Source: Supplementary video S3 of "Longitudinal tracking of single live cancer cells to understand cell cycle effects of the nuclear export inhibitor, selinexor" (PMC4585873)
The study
The authors follow individual human HT1080 fibrosarcoma cells by time-lapse microscopy, using fluorescent cell cycle indicators (FUCCI), to see how single cells respond to drugs.

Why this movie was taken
It belongs to the tests of the FUCCI reporters with well-known drugs, before selinexor is studied. The cells here are in 8 µM PD0332991, a Cdk4/6 inhibitor; no selinexor is present. The tracked cell is in the centre of the field and was in G1-phase when treated. Fluorescence is overlaid on phase-contrast (grey). Red is mKO2-hCdt1(30/120), present in G1; green is mAG-hGeminin(1/110), present in S, G2 and mitosis until anaphase; both together look yellow to orange and mark early S-phase. Single panel, one image every 10 min, with a clock in hours printed at lower left, 0 to 36 h. No scale is given.

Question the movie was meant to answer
What do the FUCCI signals report about the cell cycle state of this cell over time in the Cdk4/6 inhibitor?

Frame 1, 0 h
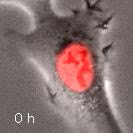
This HT1080 fibrosarcoma cell is in G1: mKO2-hCdt1 fills its single oval nucleus, with no evident mAG-Geminin signal. The reporters read out protein destruction. From other work, APC/C-Cdh1 keeps destroying the Geminin fragment during G1, while the Cdt1 fragment builds up until SCF-Skp2 removes it around S-phase entry. A nucleus carrying only Cdt1 therefore has active APC/C and has not yet committed to replicating its DNA.

Normally, cyclin D-Cdk4/6 starts phosphorylating Rb, E2F is released, and cyclin E/A-Cdk2 and Emi1 then shut off APC/C-Cdh1. Geminin would appear while Cdt1 was still present, giving the double-positive early S-phase nucleus. PD0332991 blocks the first step, so Rb should hold E2F back; HT1080 cells are known to lack p16, a natural brake on Cdk4/6, so the drug in effect replaces it.

The cell is spread and attached, with granular, organelle-rich cytoplasm around an intact interphase nucleus; the dense patches inside are probably nucleoli showing through the overlay. It shows no mitotic rounding or blebbing. One frame cannot separate an ordinary G1 from an arrested one; the test is whether Cdt1 persists without Geminin far beyond a normal G1.

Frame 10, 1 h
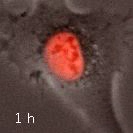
The cell is still dominated by mKO2-hCdt1 and reads as late G1, but its nucleus may already be edging toward S-phase. The slightly more orange tone has two sources. The whole overlay darkens and warms, background included, until a little after 1 h. Beyond that common shift, the nucleus gains a small mAG-Geminin excess over its surroundings that grows through the interval, and in the last 20 min or so Cdt1 starts to slip from its display ceiling while the background is steady. APC/C-Cdh1 is therefore probably starting to be shut off, which is what should happen just before SCF-Skp2 clears the Cdt1 fragment. The excess is faint, so this is a hint of the transition and not proof. If it continues, PD0332991 came too late to hold Rb active in this cell.

Outside the nucleus, the cell is far from static. Its granular organelles, at first concentrated beneath the nucleus, shift to flank and cap it, and the cytoplasm between nucleus and one lateral margin widens. The dark, spiky features at the margins, probably membrane folds or ruffles, move and change form. Spreading and organelle transport thus continue, as expected if the drug is not poisoning the cell. The oval nucleus stays intact, with no rounding or blebbing.

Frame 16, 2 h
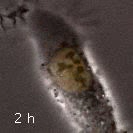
The cell leaves G1 and enters S-phase despite the drug. Its nucleus loses most of its mKO2-hCdt1 signal in about an hour, passing through orange to a dim yellow-olive while the background hardly changes, so SCF-Skp2 is probably now destroying the Cdt1 fragment. The mixed signal reflects residual Cdt1 alongside mAG-Geminin, as expected once APC/C-Cdh1 is shut off. Geminin is weak but is not merely unmasked as Cdt1 falls: its excess over the surroundings rises by about half in the same hour, continuing the faint gain seen earlier. A continued rise would confirm S-phase.

The cell had probably passed its Cdk4/6-dependent step before treatment, leaving cyclin E/A-Cdk2 to carry it forward without Cdk4/6.

Meanwhile the cell narrows from a broad sheet into a thicker, elongated body with bright margins, its organelles gathered on one side of the nucleus and a smooth, organelle-poor lobe on the other. This is probably migratory repolarisation, not mitotic rounding: the nucleus and nucleolus-like patches remain intact.

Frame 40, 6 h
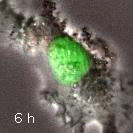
The cell has completed the G1-to-S switch and is probably now well into S-phase. By 3 h its nucleus has lost the mixed signal and carries essentially mAG-Geminin alone, which then brightens steadily to 6 h while the background stays similar. This confirms the entry suspected at 2 h: SCF-Skp2 has probably cleared the Cdt1 fragment, and APC/C-Cdh1 stays off, so newly made Geminin accumulates. The reporter cannot separate S from G2, though four hours is probably too short for replication to be finished.

PD0332991 therefore does not stop this cell once committed; cyclin E/A-Cdk2 presumably drives replication without Cdk4/6.

The smooth, organelle-poor lobe is gone; granular cytoplasm and dark, ruffled margins now flank the nucleus, consistent with continued motility. The reddish granules are outside the nucleus, so they are probably autofluorescent vesicles, not returning Cdt1. The nucleolus-like patches round up by 5 h, then blur at 6 h, probably under the brighter, granular overlay, since the nucleus stays smooth and oval without mitotic rounding.

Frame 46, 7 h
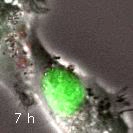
The cell remains in S/G2: its nucleus carries bright mAG-Geminin with no returning nuclear mKO2-hCdt1, so APC/C-Cdh1 presumably stays off. Geminin is still accumulating. Its nuclear excess over the surroundings grows by roughly a third within this hour, although the brightest parts of the nucleus are beginning to reach the display ceiling, so the rise is, if anything, underestimated.

The other main change is in cell shape. Facing open space, the ruffled margin becomes a smooth, concave edge, while the broad lamella beyond the nucleus gives way to a narrower body with a long, straight edge. Actomyosin tension between adhesions probably draws these edges taut. Dark spikes appear on the opposite flank, either protrusions or retraction fibres. Motility thus continues during S/G2.

A bright boundary now separates the reddish granules from the tracked cell, so they may belong to a neighbour, contrary to my assumption at 6 h.

Distinct round, nucleolus-like patches reappear before blurring again, supporting an overlay or focus effect at 6 h rather than nucleolar disassembly. The nucleus remains intact, without mitotic rounding.

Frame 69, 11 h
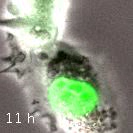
The tracked cell remains in S/G2, about nine hours after losing nuclear Cdt1, so it is probably in late S or G2, which FUCCI cannot separate. Its mAG-Geminin climbs to the display ceiling by about 8 to 9 h and stays there, concentrated in a smooth nucleus, implying that APC/C is still off. The nucleolus-like patches become clearer, arguing against late prophase, when nucleoli normally disperse.

The cell first keeps a narrow stalk toward its neighbour. By 10 h granular organelles spread beside the nucleus into its broadening base; by 11 h the stalk has gone and organelles cap a more compact cell, whose nucleus now lies crosswise. Actomyosin contraction and adhesion remodelling probably drive this retraction, and it is not mitotic rounding.

The neighbour now appears thick and phase-bright, with diffuse Geminin-like signal across its body. It may be in mitosis after nuclear-envelope breakdown but before anaphase, though the bright overlay makes this tentative. Its earlier cycle history is unknown.

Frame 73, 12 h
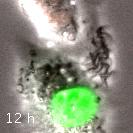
The tracked cell is still in S/G2, now roughly nine hours after losing nuclear Cdt1, so APC/C presumably remains off: mAG-Geminin stays bright and concentrated in a smooth nucleus with no nuclear mKO2-hCdt1. The nucleus turns and becomes less elongated, but its nucleolus-like patches persist and the cell stays spread, so this is probably mechanical reshaping rather than mitotic entry.

The cell is repolarising. It first extends an arm alongside its neighbour, then loses it as granular cytoplasm broadens on that flank. Bright round vesicles among the organelles could be macropinosomes.

The neighbour loses its diffuse Geminin-like signal within about 20 min, between 11 and 12 h, leaving a faint reddish body. This fits APC/C-driven Geminin destruction at anaphase and strengthens the mitosis reading. However, no chromosome separation or daughters are visible, and the reddish signal may be autofluorescence or Cdt1. The neighbour also begins to respread: beyond the bright boundary between the cells, dark, curled folds multiply across a thin lamella that appears continuous with its body, probably actin-driven ruffles.

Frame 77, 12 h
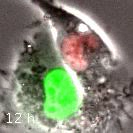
The tracked cell remains in S/G2: mAG-Geminin stays bright in its nucleus without mKO2-hCdt1, and the sharp nucleolus-like patches still argue against late prophase. A weak Geminin-like tint also fills its smooth cytoplasm. It is clearly above the cell-free background and stops at the cell border, so it is probably a small cytoplasmic reporter pool, though cell thickness affects how visible it is.

The neighbour spreads alongside, turning from a thick, phase-bright body into a flatter cell with a granular sheet. Its reddish signal resolves into a patchy, lobed nucleus, most likely mKO2-hCdt1. After the rapid Geminin loss, this supports mitotic exit into G1. The lobes could reflect recent nuclear reassembly or faulty division; no sister is visible.

The bright boundary between the cells sharpens, with the curled ruffles on the neighbour's side. The tracked nucleus turns parallel to this boundary, elongates and becomes indented on its organelle side, probably through cytoskeletal tension and crowding.

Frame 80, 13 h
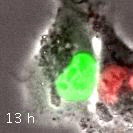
The tracked cell remains in S/G2, about eleven hours after losing nuclear Cdt1. APC/C presumably stays off, since mAG-Geminin remains bright in the nucleus, and the sharp nucleolus-like patches argue against late prophase.

The nucleus shortens, swings and broadens at one end as its indentation deepens. Granular organelles bunch into that hollow, leaving a thinner, organelle-poor lamella behind them. This is probably the centrosome-Golgi region, with its microtubules and actomyosin pressing on the nucleus as the cell repolarises. A small rounded knob beside the nucleus lengthens into a bright-rimmed finger continuous with the organelle cluster, possibly thick cytoplasm squeezed into a ridge.

The neighbour's nuclear reddish signal becomes stronger and more sharply bounded, with no returning Geminin. This favours real mKO2-hCdt1 accumulation in early G1 over autofluorescence. Its smaller lobe looks nearly separate, so the cell may be binucleate or have one lobed nucleus. Having apparently entered G1 in the drug, it should be more exposed to Cdk4/6 block than the tracked cell was.

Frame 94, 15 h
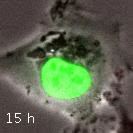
The tracked cell remains in S/G2, about twelve to thirteen hours after losing nuclear Cdt1, and is probably in late S or G2. Its mAG-Geminin stays bright and its nucleolus-like patches stay distinct, so APC/C presumably remains off and late prophase is unlikely.

Its motility machinery is much more active. Dark, curled ruffles sprout along the thin lamella beyond the organelle cluster and shift round the margin within tens of minutes, probably through Rac-driven branched actin assembly. One briefly forms a ring, possibly a macropinocytic cup, though no uptake can be followed. The opposite flank thickens into a phase-bright edge, then flattens as the cell spreads and draws out a long, tapering arm. The organelles condense into a cap over the nuclear hollow; nucleus and cap turn together and the hollow becomes shallower, consistent with cytoskeletal coupling.

The cells separate, and their bright boundary disappears. Before leaving view, the neighbour's Cdt1 signal strengthens and looks smoother without Geminin, further supporting G1; whether it is binucleate remains unresolved.

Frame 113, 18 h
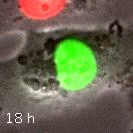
The tracked cell remains in S/G2 by its Geminin signal, about fifteen hours after losing nuclear Cdt1, but its reporter balance begins to change. mAG-Geminin stays at the display ceiling, so APC/C presumably remains off. From about 18 h, though, a faint nuclear mKO2-hCdt1 signal starts to rise above the floor it had held since early S-phase. The eye barely catches it, and the background becomes no redder over these last frames, so it may be a real, weak return of Cdt1 and a first sign that SCF-Skp2 activity is slipping. The nucleolus-like patches are distinct for most of the interval and less sharp at the end; similar blurring reversed before, so I would not call it prophase.

The nucleus turns by roughly a quarter, slowly at first and faster after 17 h. Its flattened face keeps facing the organelles as their compact cap loosens into separate granules and large, round, dark bodies, possibly vesicles or lysosomes. This joint turn supports cytoskeletal coupling, probably through microtubule motors and actomyosin. A dark ruffle curls into a horseshoe at the margin, so actin remodelling continues.

A cell with a bright, Cdt1-only nucleus arrives, and a phase-bright boundary forms between the two. It is in G1, as expected under Cdk4/6 block, but its history is unknown and it need not be the earlier neighbour.

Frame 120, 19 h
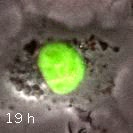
The tracked cell now carries both reporters: mAG-Geminin stays at its ceiling in a smooth nucleus, so APC/C presumably remains off, while nuclear mKO2-hCdt1 climbs steadily, roughly tripling over the interval. The rise began while the strongly Cdt1-positive G1 cell was still in view, and the background grows no redder, so it is a change in this nucleus and not a rescaled display. SCF-Skp2 is probably destroying the Cdt1 fragment less well, as would happen if Cdk2 activity were falling. It cannot be a new early S-phase, because Geminin was already high.

The nucleolus-like patches mostly persist and the cell stays spread, so prophase is not evident. The nucleus tilts and tapers, keeping its flatter side toward the large, round vesicles gathered along a bright margin. The horseshoe ruffle opens into a strand, leaving a row of dark bodies, possibly collapsed folds or vesicles. New curled ruffles appear near the opposite margin, though they may belong to another cell.

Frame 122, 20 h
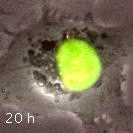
The tracked cell moves further into the mixed state, about seventeen hours after losing nuclear Cdt1. mAG-Geminin stays bright, so APC/C-Cdh1 is presumably still off, while mKO2-hCdt1 keeps building across much of the nucleus, by more than a third in these 20 min. The extranuclear granules do not redden in step, as expected for a nuclear reporter that is escaping destruction. Slower SCF-Skp2 removal of the Cdt1 fragment is the likeliest cause; it does not indicate a second early S-phase.

The nucleolus-like patches blur as the nucleus becomes rounder and smoother. That could be early chromatin condensation, but similar blurring reversed before, and the spread cell shows no mitotic rounding.

The reddish granules and dark bodies on one flank draw in along the nuclear edge, probably by microtubule transport or margin retraction, while the large vesicles stay beside the flatter face.

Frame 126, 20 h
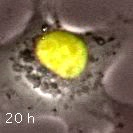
The tracked cell is regaining mKO2-hCdt1 while still carrying mAG-Geminin. The mixed nuclear signal builds until Cdt1 too reaches its display ceiling at the end of the interval, so SCF-Skp2 is probably no longer clearing the Cdt1 fragment. Geminin shows no fall yet: it stays at or near its own ceiling, and the darker yellow areas of the nucleus are mostly where nucleoli lie. This is not the usual late-G2 pattern, since an untreated HT1080 cell from the same study shows no Cdt1 signal from S-phase until it rounds for mitosis. If Geminin now disappears without division, APC/C-Cdh1 has probably been reactivated and the cell is leaving the cycle undivided, with replicated DNA. Cdk4/6 inhibition could contribute, but one cell cannot show that.

Darker nucleolus-like patches return, so the blurring I raised as possible early condensation is not supported. The nucleus turns, its flattened face still toward the vesicles. Concave cell edges deepen, one closing in on the nucleus, probably as actomyosin retracts the margin between adhesions; the cell stays spread.

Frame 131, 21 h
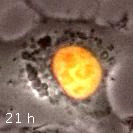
The cell is now losing mAG-Geminin with mKO2-hCdt1 at its display ceiling, and without having entered mitosis. The mixed nuclear signal shifts steadily toward Cdt1 over about 50 min. Because Cdt1 can no longer rise on the display, this shift comes mainly from Geminin, whose excess drops by about a fifth and comes off its ceiling. The loss is gradual, unlike the neighbour's Geminin loss between 11 and 12 h, which took about 20 min. The sharper nucleolus-like patches, smooth nuclear border and spread body argue against prophase or anaphase. APC/C-Cdh1 is therefore probably being reactivated in late S or G2, perhaps through falling Cdk2 activity, with p53-p21 one possible cause. Substantial Geminin remains, so division is not yet excluded.

The concave margin that had closed on the nucleus is replaced by spreading cytoplasm, so that retraction reverses rather than leading to rounding. The nucleus turns, still facing the large vesicles with its flatter side, but moves away from them as they line up along the bright margin. Dark granules spread around its opposite edge, probably carried along microtubules.

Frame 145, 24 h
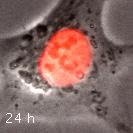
The tracked cell is switching from S/G2 to a G1-like reporter state without dividing. mAG-Geminin fades smoothly, reaching half its ceiling at about 22.5 h; at 23 h more than a third remains, so the nucleus is still mixed, and by 24 h mKO2-hCdt1 dominates with only a small Geminin remnant. The background becomes slightly less red meanwhile, so this is not display rescaling. APC/C-Cdh1 is therefore probably active again, while weak SCF-Skp2 activity lets Cdt1 persist. The pace is telling: in other work Geminin is destroyed within 30 min at mitosis, but takes over 4 h when G2 cells collapse into a G1-like state (PMC12316910).

The cell stays spread around one smooth nucleus with clear nucleolus-like patches, so this is mitosis skipping, resolving the doubt left at 21 h. The cell is probably tetraploid, though DNA content is not measured. In other cells, Cdk4/6 inhibition during S/G2 lowers cyclin A2 and Cdk2 activity, and those that do not reach mitosis in time reactivate APC/C and exit undivided (PMC10338338); p53-p21 is another possible route.

Granules disperse along a cytoplasmic arm between concave margins, while the large vesicles remain beside the nucleus. A ring-like vesicle comes to overlap the nucleus, probably above or below it.

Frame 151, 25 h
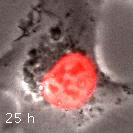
The tracked cell completes its switch to the G1-like state: its single nucleus carries strong mKO2-hCdt1 while the last mAG-Geminin fades, reaching essentially the Cdt1-only floor by about 25 h. Geminin loss has thus taken roughly four hours, so APC/C-Cdh1 presumably came back gradually and now stays active. The distinct nucleolus-like patches and spread body fit continued interphase after the skipped mitosis.

The cell has left the cycle without losing motility. Beyond the large vesicles, a concave margin fills within about half an hour as a lamella with dark, curled ruffles advances into open space, probably through Rac-driven actin assembly. The ruffles then merge into a ragged, spiky front. The opposite concave margin closes almost onto the nucleus, then draws back slightly, so adhesion and tension are still being remodelled there. The nucleus flattens and tapers toward the vesicle cluster, probably under cytoskeletal load. Ring-like vesicles shift across its outline, supporting a position above or below it.

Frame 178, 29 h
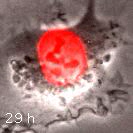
The tracked cell holds its G1-like state, four to five hours after the last Geminin signal faded: its single nucleus stays strongly mKO2-hCdt1-positive with no evident mAG-Geminin, so APC/C-Cdh1 presumably remains active and SCF-Skp2 weak. This fits Rb-enforced arrest under Cdk4/6 inhibition, but it is not yet clearly longer than an ordinary G1. The deeper tone at 29 h probably reflects darker phase contrast beneath a saturated signal, not more Cdt1.

By 26 h the nucleus loses its tapered end and becomes oval. Its nucleolus-like patches appear as large, partly joined bodies and then keep nearly the same arrangement. Some may have fused, and ribosome production probably continues without division.

The cell keeps remodelling. One concave margin closes against the nucleus by 28 h, then eases away. By 29 h another taut edge presses on the nucleus beside a narrow stalk, while vesicles and thick cytoplasm form a crescent opposite, with curled ruffles beyond. This suggests a retracting rear and a new actin-driven front, if those ruffles belong to this cell.

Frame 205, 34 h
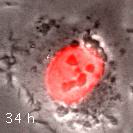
The tracked cell keeps its G1-like state, now about nine hours after the last Geminin signal faded. Its single nucleus retains mKO2-hCdt1 with no evident mAG-Geminin, so APC/C-Cdh1 presumably stays active and SCF-Skp2 weak. Lasting this long, the state favours Rb-enforced arrest under PD0332991 over an ordinary G1, which lasts about five hours in an untreated cell of this study, though permanence is untested. The paler nuclear tone after 31 h stays free of a mixed signal and accompanies cell flattening, so it probably reflects brighter phase contrast, or a thinner nucleus, rather than Cdt1 destruction.

The nucleus turns by nearly half a turn up to 32 h, then swings back by about 30 degrees and pauses. Its nucleolus-like patches turn as a set. The vesicle crescent moves the same way but by less, ending as two clusters flanking granular cytoplasm, so the coupling between nucleus and organelles is only partial and the nucleus can slip past them.

By 32 h, spreading cytoplasm replaces the taut margin and stalk. The retracting rear I inferred at 29 h was therefore transient; the cell ends broad and flat, with ruffles on another flank and no mitotic rounding.

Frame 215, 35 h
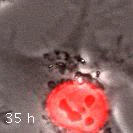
The cell keeps its arrested, G1-like reporter state, now nearly eleven hours after the last Geminin signal faded: mKO2-hCdt1 fills the single nucleus with no evident mAG-Geminin, so APC/C-Cdh1 presumably stays active. It remains undivided, with distinct nucleolus-like patches and no mitotic rounding.

The arrested cell is still motile and has probably formed a trailing rear. From about 35 h, smooth concave margins close in beyond the vesicles, leaving a thin tapering tail. The dark vesicles first stretch into its base, then bunch up again as nucleus and vesicles shift away from it. Actomyosin contraction between remaining adhesions probably drives this retraction; the presumed front is out of view. The curled ruffles on the other flank also pass out of view.

The nucleus resumes its backward swing, turning by nearly another quarter, mostly before 35 h, and becomes rounder. Its nucleolus-like patches turn with it, but the vesicle cap stays on the tail-facing side, again showing that the nucleus can slip past its surrounding organelles.

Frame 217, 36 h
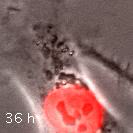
The cell ends the movie in its G1-like state, about eleven hours after the last Geminin signal faded: one undivided nucleus carries mKO2-hCdt1 with no evident mAG-Geminin, and its nucleolus-like patches stay distinct. APC/C-Cdh1 therefore presumably remains active and SCF-Skp2 weak. The full sequence is S-phase entry despite PD0332991, a long S/G2, then exit without mitosis, so this late "G1" signal probably marks a tetraploid, Rb-arrested cell. DNA content and permanence are untested, and one cell cannot prove that the drug caused the skip.

Over the last 20 min or so, the cytoplasm beyond the nucleus elongates. The bunched vesicles string out into a column about twice as long, while a compact group stays against the nuclear edge. Straight, phase-bright margins draw up on both sides, one flattening the nuclear flank. Microtubule transport and actomyosin tension probably align this arm, though nuclear movement away from the vesicles contributes. The nucleus turns only slightly, so its earlier rotation has slowed.

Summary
FUCCI reads out protein destruction. In G1, APC/C-Cdh1 removes the Geminin fragment while Cdt1 accumulates; at S-phase entry, APC/C-Cdh1 is shut off, so Geminin rises, and SCF-Skp2 removes Cdt1. PD0332991 blocks Cdk4/6, which should keep Rb active and hold cells in G1.

This cell starts with nuclear Cdt1 alone (0 h), shows a first hint of Geminin at about 1 h and enters S-phase by about 2 h, so it had probably already passed its Cdk4/6-dependent step. Geminin alone fills the nucleus from about 3 h to 18 h, while the cell stays motile. Cdt1 returns faintly from about 18 h and plainly from 19 h; Geminin then fades slowly from about 21 h, is halved by about 22.5 h and is gone by about 25 h. The cell neither rounds up nor divides. It presumably reactivates APC/C-Cdh1 in late S or G2 and skips mitosis, probably becoming tetraploid. The G1-like state lasts to 36 h, consistent with Rb-enforced arrest, while ruffling, spreading and retraction continue.

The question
The reporters show G1 (0 to about 1 h), a Cdt1-to-Geminin switch (about 1 to 3 h), S/G2 (about 3 to 18 h), a mixed state (about 18 to 24 h) and a Cdt1-only state (about 25 to 36 h). The mixed state is not early S-phase, because Geminin was already high; it marks Cdt1 returning before Geminin is lost. An untreated HT1080 cell in another movie of the study shows no such return before it divides. The last state resembles G1 in its protein-destruction activity but was reached without division.

The movie answers the question clearly for reporter sequence (0, 2, 11, 19, 20 to 25 and 36 h) and only partly for cell cycle state. It cannot separate S from G2, measure DNA content, prove permanence or show from one cell that the drug caused the skip. Nuclear size does not settle ploidy: the nucleus looks larger once Cdt1 dominates, but its Geminin-defined outline does not grow from 19 to 24 h, so much of the change is a saturated-signal effect.

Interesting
1. Cdt1 returns (about 18 h) before nuclear Geminin clearly falls (about 21 h), and that fall takes about 4 h. Falling Cdk2 activity may weaken SCF-Skp2 before APC/C-Cdh1 returns. In other cells pushed from G2 into a G1-like state, p21 rises first and Geminin loss takes over 4 h, against 30 min in mitosis (PMC12316910); but cells lacking p21 can also exit undivided after Cdk4/6 inhibition (PMC10338338). I am only moderately sure of the order: nuclear Geminin sits at its display ceiling, and the faint cytoplasmic signal already wanes between about 14 and 20 h, though flattening could do that. Test: unsaturated separate channels with a Cdk2 sensor, and depletion of p21 or Cdh1.

2. The exit comes late. Cdt1 stays away for about 15 h, roughly twice the whole S/G2 of the untreated cell (about 7 to 8 h). In MCF-10A cells, Cdk2 activity lasts about 15 h after mitogen signalling is lost, set mainly by the long half-life of cyclin A2, and cells exit if mitosis does not come first (PMC10338338). This cell may simply have been too slow to reach mitosis; why it was slow is unknown. Test: follow cyclin A2 and replication in many treated cells, and see whether changing cyclin A2 stability shifts the exit time.

3. Large, round vesicles gather beside the nucleus from about 16 h and persist. They could be macropinosomes from the active ruffles, or swollen lysosomes; PD0332991 is a weak base that is trapped in lysosomes in other cells (PMC6756094). However, a G1-arrested cell in the same drug shows mainly fine perinuclear granules, so the drug alone may not explain them. I am unsure of their identity. Test: dextran uptake, LAMP1 labelling, and comparison with vehicle or Cdk4/6 knockdown.

